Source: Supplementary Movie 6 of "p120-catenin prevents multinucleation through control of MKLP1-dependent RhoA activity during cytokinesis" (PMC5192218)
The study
The authors ask whether p120-catenin (p120), a protein known for its role in cadherin-based cell-cell adhesion, also has a role in cell division. They use cultured tumour cell lines in which doxycycline (dox) switches on a short hairpin RNA that silences p120 (p120-iKD).

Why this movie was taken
It is the p120-depleted (dox-treated) half of a pair filmed to follow actin in dividing cells; Supplementary Movie 5 is the untreated control. Human U2OS cells carry GFP-actin (green, actin) and H2B-mCherry (red, chromatin; orange where it overlaps green). Single panel, merged channels, 100x live imaging on a Personal DeltaVision microscope. The printed clock runs from 00:00 to 01:08 over 35 frames; its units are not stated but are most likely hours:minutes, so about 2 min per frame. Scale bar 10 µm.

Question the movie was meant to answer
Where is actin found in a p120-depleted cell over the course of division, and how does its distribution change with time?

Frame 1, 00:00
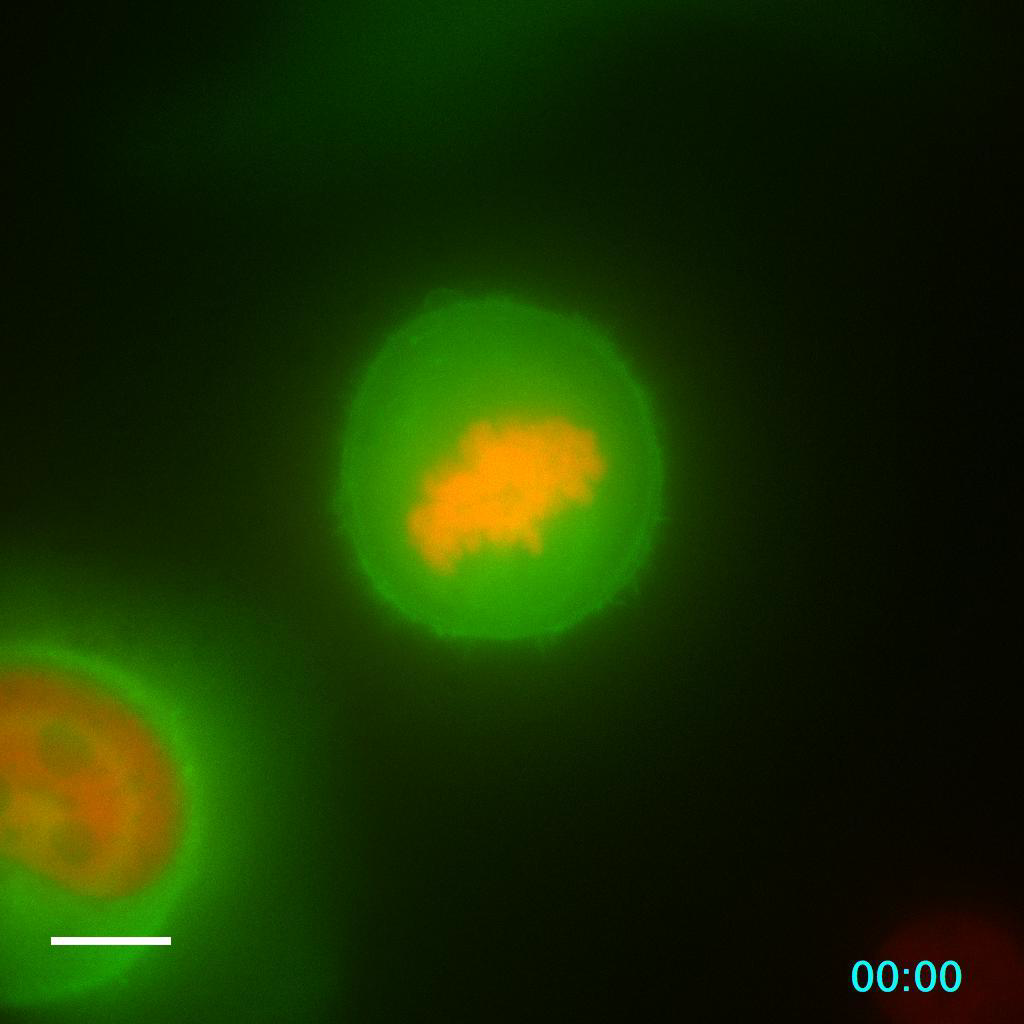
This U2OS cell is in mitosis, probably metaphase, with its actin still arranged for rounding rather than cleavage. H2B-mCherry shows the condensed chromosomes gathered into one broad band, about 18 by 11 µm, across the cell middle. None lies stray in the cytoplasm, so the band's breadth and its jutting arms more likely mean a tilted plate than incomplete alignment. The cell is nearly round, about 27–29 µm across. GFP-actin forms a thin, fairly even cortical rim bearing fine projections, probably retraction fibres or microvilli, and one small bleb. Much of the GFP-actin is diffuse in the cytoplasm, where a large unpolymerised pool and out-of-focus light both contribute. No equatorial enrichment is visible. The neighbour is in interphase, its intact nucleus showing nucleoli as gaps in the H2B signal.

In dividing animal cells generally, the rounded actomyosin cortex resists internal pressure. After anaphase, spindle signals activate RhoA at the equator; formins and myosin II then build a contractile ring there while the poles relax. p120 is best known for stabilising cadherins, but it also influences Rho-family GTPases, so its loss could plausibly disturb where actin assembles or contracts. The test comes when the chromosomes separate: does actin concentrate at the equator, stay there, and complete division? Any defect must be judged against the untreated control.

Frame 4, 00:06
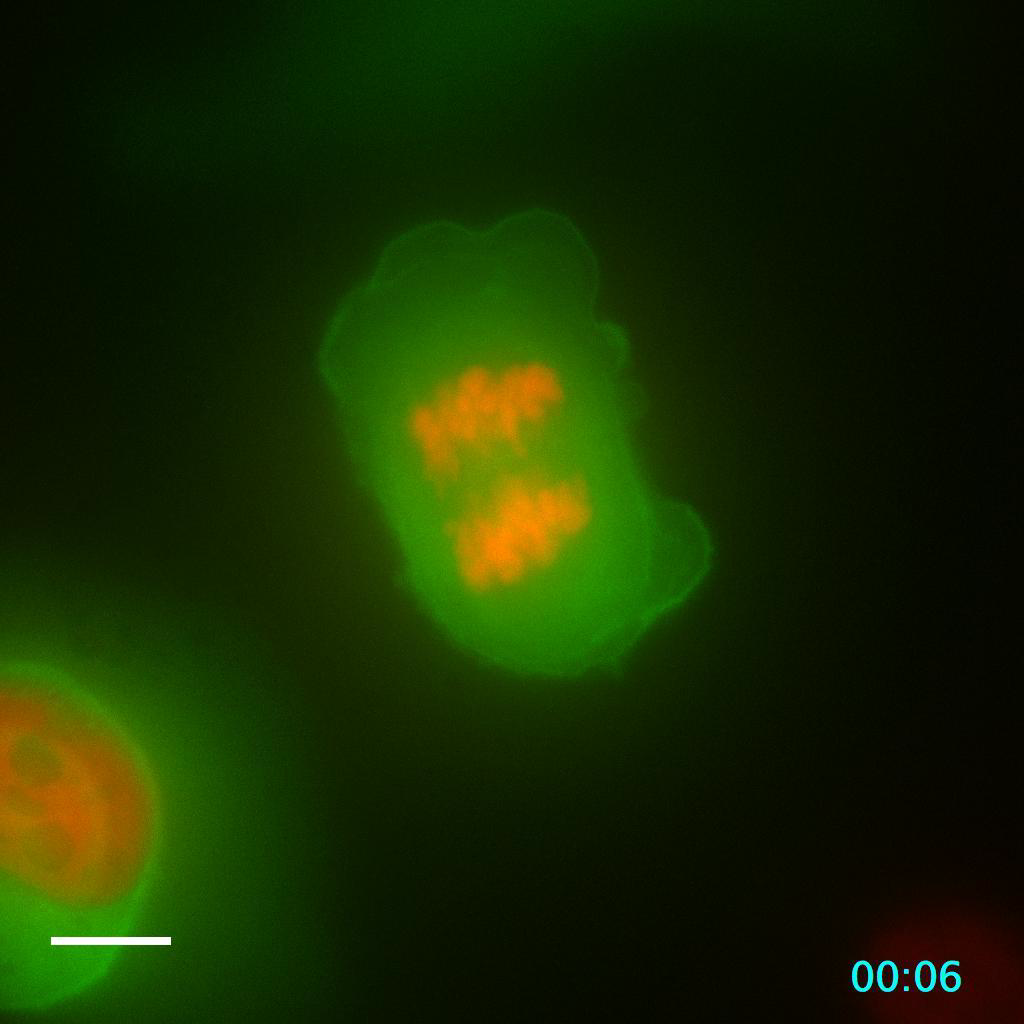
The cell has entered anaphase, and its cortex is giving way near the poles before any contractile ring is visible. The chromosomes are still together at 00:02, start to part by 00:04 and form two sets about 10 µm apart by 00:06, with arms trailing toward the midzone.

As the chromatids part, large blebs swell at one pole and its shoulder by 00:04, then at the opposite end's flank by 00:06, when the cell is about 40 µm long. Blebs form where pressure pushes membrane off a weak cortex; the GFP-actin rims on these suggest that cortex is reassembling under the membrane, and a faint line across the base of the later bleb may be the old cortex. The equatorial sides have straightened, but GFP-actin shows no clear enrichment there and no furrow.

The untreated control differs already: its chromosomes part by 00:04 too, yet at 00:06 it has smooth poles and a deep furrow on both sides. Mild polar blebbing is also part of normal anaphase in other cells, where polar actin is depleted (PMC8065111), so the stronger sign here is large blebs together with a late furrow. One cell of each kind cannot prove that p120 loss is the cause.

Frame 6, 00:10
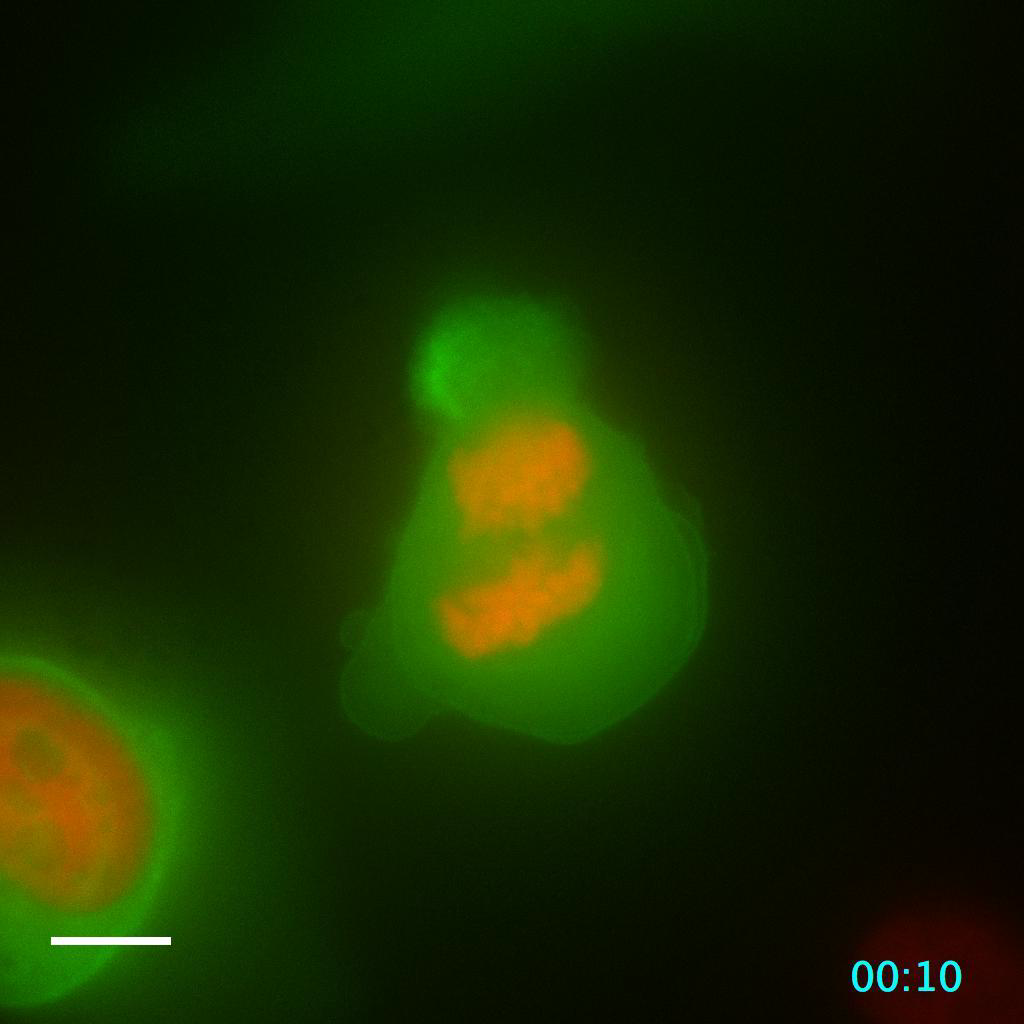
The cell's two ends are contracting in turn, driving cytoplasm back and forth and carrying the spindle with it, while no furrow holds between the chromosome sets. At 00:08 the end that had bulged from its flank is the smaller one, bounded by strong, folded GFP-actin, and the cell narrows around that end's chromosomes. By 00:10 the opposite end has shrunk to a lobe about 14 µm wide with GFP-actin concentrated on one side, and both chromosome sets sit in the other, swollen end, which carries thin-rimmed new blebs. The sets moved together by about 7 µm but remain roughly 11 µm apart, so this is displacement of the spindle, not further segregation.

Probably actomyosin at the contracting pole raises pressure and forces cytoplasm into the weaker one. Similar oscillations occur when anillin is depleted or polar contractility is unbalanced; p120 loss could act through RhoA, but that is inference. Cell tilting and defocus may exaggerate the lobe's shape and brightness.

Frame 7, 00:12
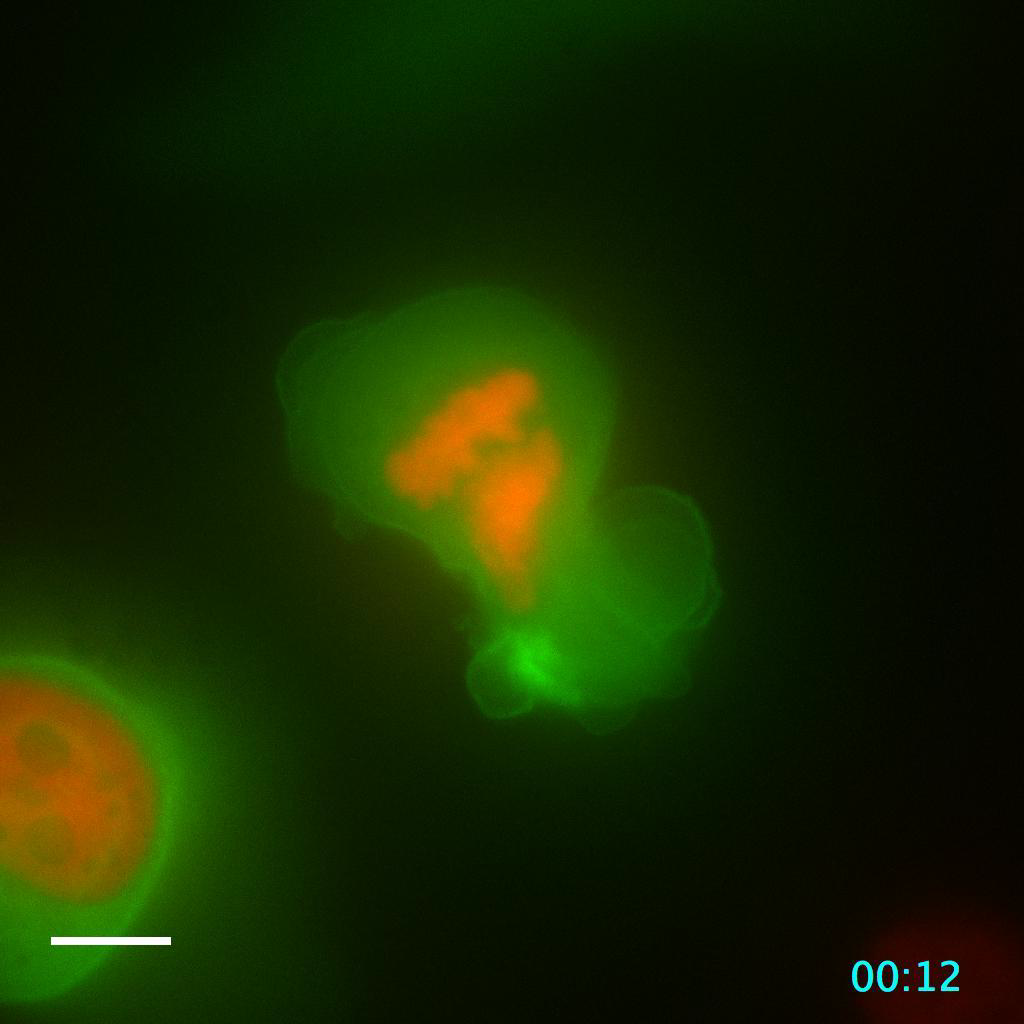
The oscillation has reversed: the end that swelled at 00:10 has now contracted, and the opposite lobe has refilled to about 28 µm across. GFP-actin has switched ends too. The dense patch on the former lobe is gone, and a new one lies in the contracted end, at the base of a small bleb. A larger bleb, about 10 µm across, bulges from that end's flank with a thin GFP-actin rim, suggesting that pressure there is breaking weak cortex even as the end contracts. Contraction has alternated in each recent frame, a cycle of roughly 4 minutes, though 2-minute sampling could hide faster swings.

The flow has probably dragged and turned the spindle: both chromosome sets have rotated, and one is wedge-shaped, tapering into the neck. Their centres are only about 8 µm apart, although tilt may foreshorten this. The neck lies beside that set rather than between the two, so it is not a properly placed cleavage furrow, and no equatorial GFP-actin band is visible.

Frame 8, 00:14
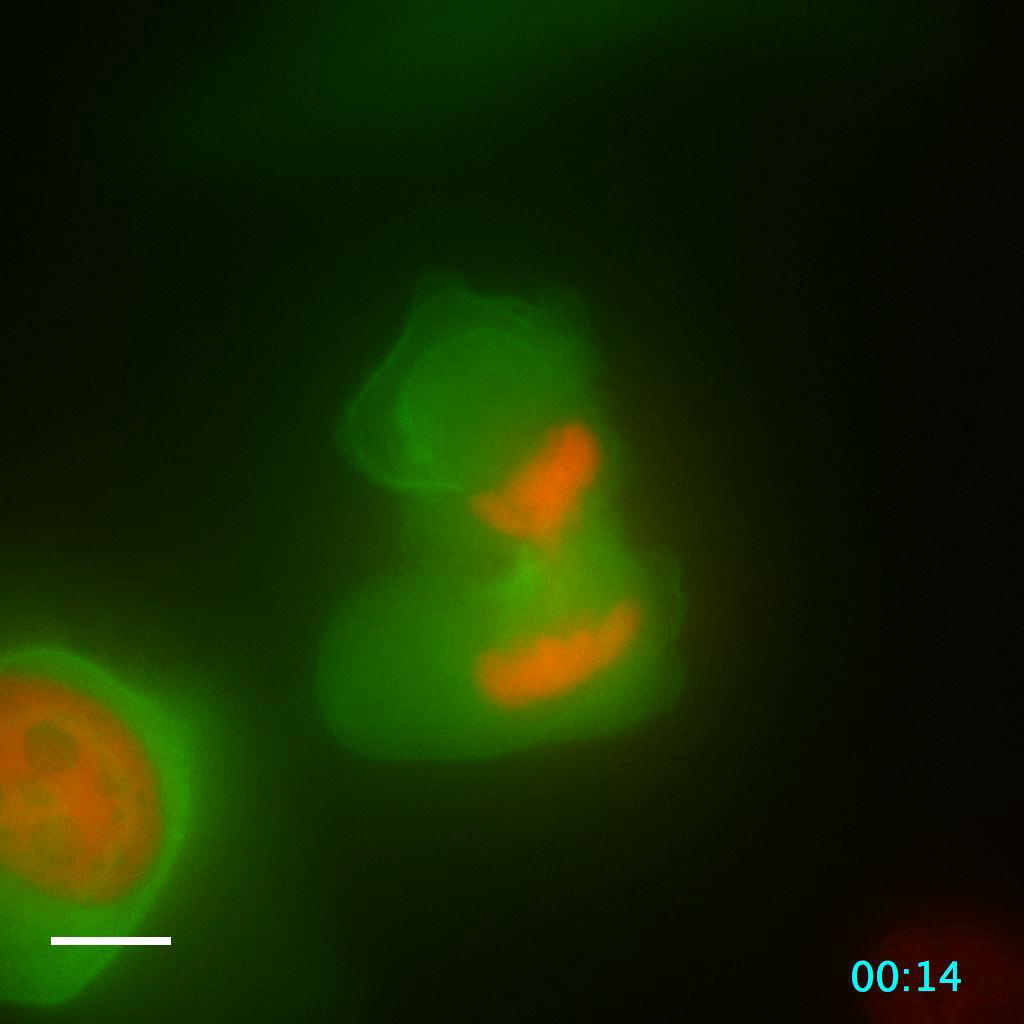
The cell has swung back again, and for the first time an actin-rich indentation lies between the two chromosome sets. The end that was contracted and blebbing at 00:12 has refilled to about 30 µm across and lost its dense GFP-actin patch, while the opposite lobe has shrunk to about 22 µm. In that lobe, a thin GFP-actin rim lies outside a second, inner arc, probably new cortex under a bleb outside the old one.

One chromosome set now sits in the refilled end and the other, with a hooked end, near the neck. Their centres are about 14.5 µm apart, up from 8; about 3 µm per minute is fast for spindle elongation alone, so the spindle has probably also turned back into the image plane, supporting foreshortening at 00:12. A faint haze of H2B-mCherry joins the sets through the neck. It is probably trailing arms, or the tail of the wedge-shaped set, lying out of focus, though lagging chromatin is possible.

GFP-actin is moderately concentrated at the notch, on one side only. This could be an early, asymmetric furrow or a fold left by the flow; whether it persists through the next swing should help tell.

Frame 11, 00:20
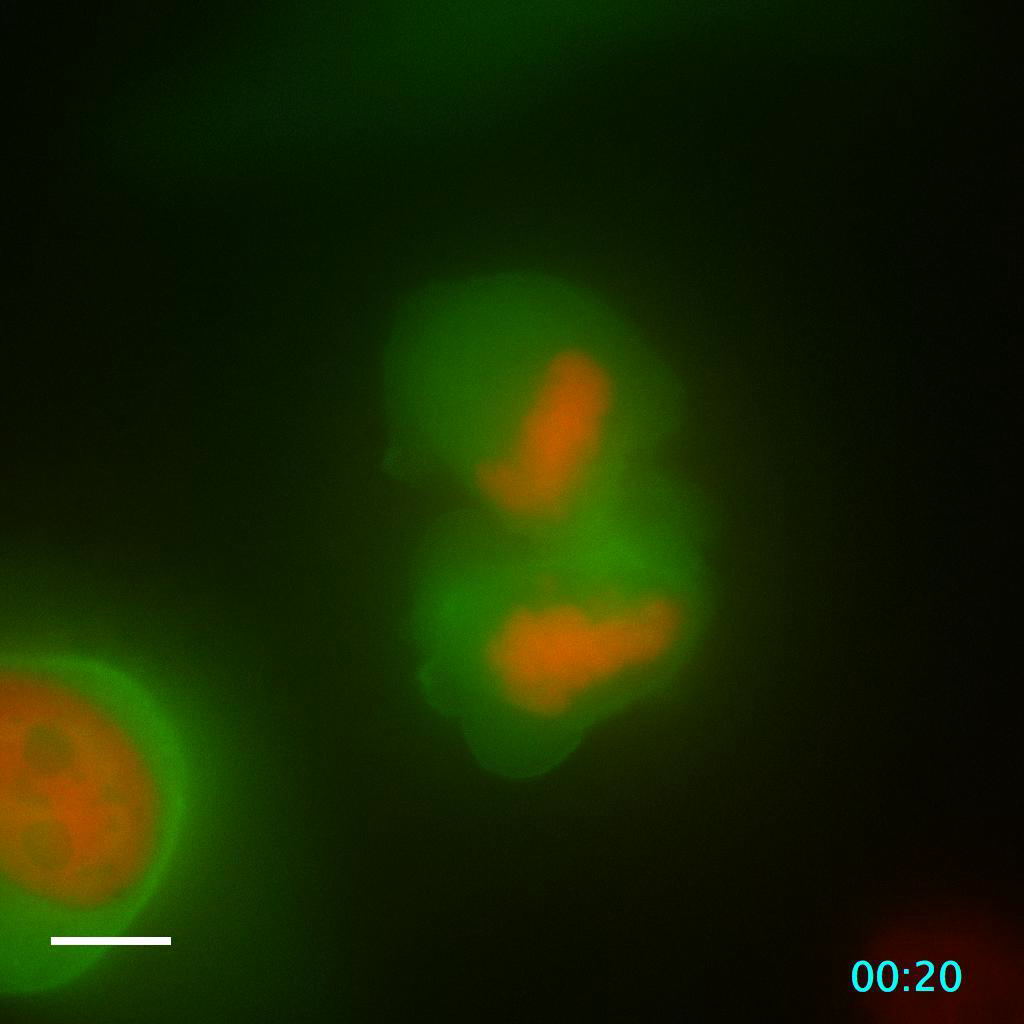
The cell now keeps a constriction between its chromosome sets, so the notch at 00:14 looks more like an early, unstable furrow than a passing fold. It indents one side at 00:16 and both sides by 00:18, yet the neck is still roughly 16 µm wide at 00:20, no narrower than before, and lies beside one chromosome set rather than midway. GFP-actin stays enriched between the sets, about 1.5 times the nearby cytoplasm, but only as a diffuse patch without a sharp band at the neck; a ring viewed obliquely or out of focus could look similar.

The poles are still contractile, but the swing has slowed. One lobe shows a strong cortical arc of GFP-actin at 00:16, then loses it and refills to about 25 µm, while the other bulges to about 35 µm with blebs before shrinking to 24 µm. The neck probably limits flow. The chromosome sets stay in opposite lobes and separate steadily to 17–18 µm, so anaphase B elongation probably continues despite the unstable cortex. The H2B haze that joined them at 00:14 has cleared by 00:16, leaving only short projections on one set, so no lasting chromatin bridge is seen.

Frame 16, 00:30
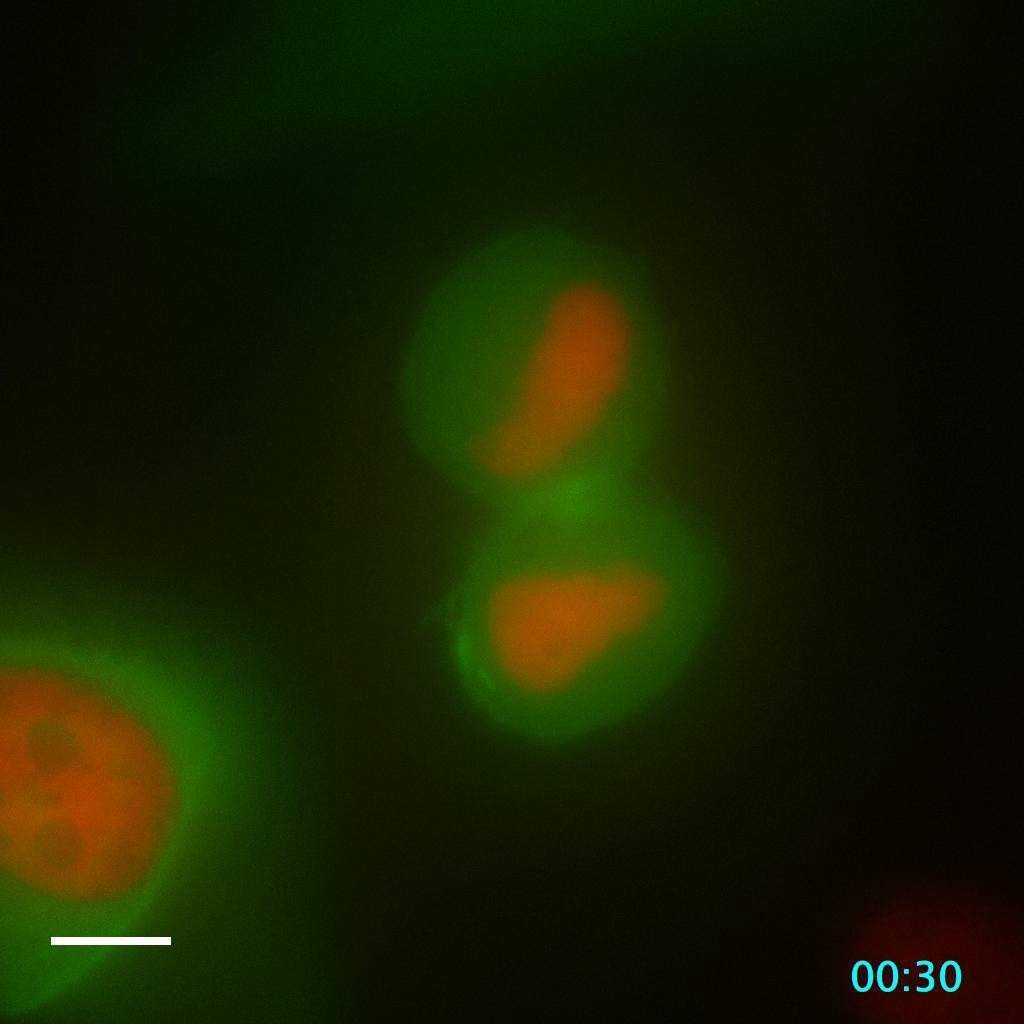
The cell has largely quietened and settled into two nearly equal lobes, with a cleavage furrow now placed between its chromosome sets. At 00:22 one lobe still carries a cluster of small, GFP-actin-rich blebs on its flank. By 00:24 they have been drawn into a dense cortical patch, probably by actomyosin reassembled under the membrane, and the lobe turns smooth. Both lobes are now about 22 µm across and the large swings have stopped. A folded actin patch returns on that flank at 00:30, so local contractility persists.

GFP-actin gathers into a compact patch at the neck by 00:26 and stays there, favouring a real, late-stabilised contractile zone. Yet the neck is still roughly 12–13 µm wide, so closure is slow.

The chromosome sets, about 20 µm apart, have separated little further. Their smoother, broader outlines probably mark early telophase decondensation, though defocus could contribute. Exit from mitosis thus appears to be proceeding while cleavage remains incomplete.

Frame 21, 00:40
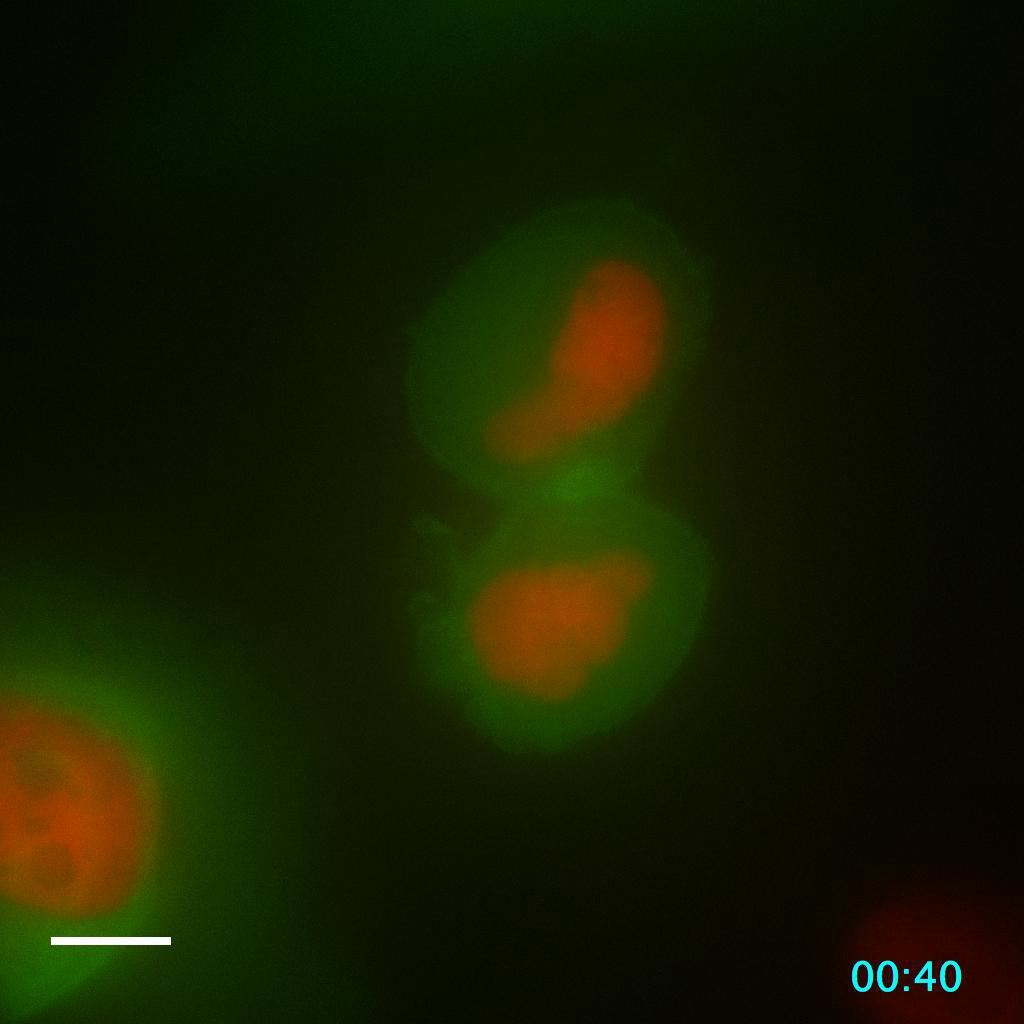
Mitotic exit continues in both lobes while cleavage makes little visible headway. The H2B-mCherry masses round up and broaden, one into a club shape and the other into a lobed block, consistent with chromatin decondensing in nuclei that are probably re-forming. Their centres are now roughly 22 µm apart. The neck remains about 11–12 µm wide, scarcely narrower than at 00:30, although anaphase began some 36 minutes ago; the untreated control furrowed on both sides within about 2 minutes of its chromosomes parting. GFP-actin persists at the neck as a stable patch, still about 1.6 times the surrounding cytoplasm and no broader than at 00:30, so actin is held there without producing much visible closure. In the control, the equatorial actin instead shrank to a small bright spot by about 00:22, probably at the midbody. Overlapping, out-of-focus lobes could hide a narrower connection here.

Cortical instability is now local. The flank patch holds until 00:34, then breaks up as a bleb emerges by 00:36; an actin arc lies at its base at 00:38, and thin, ragged protrusions replace it by 00:40. These could be blebs or early re-spreading. The lobes no longer exchange volume noticeably.

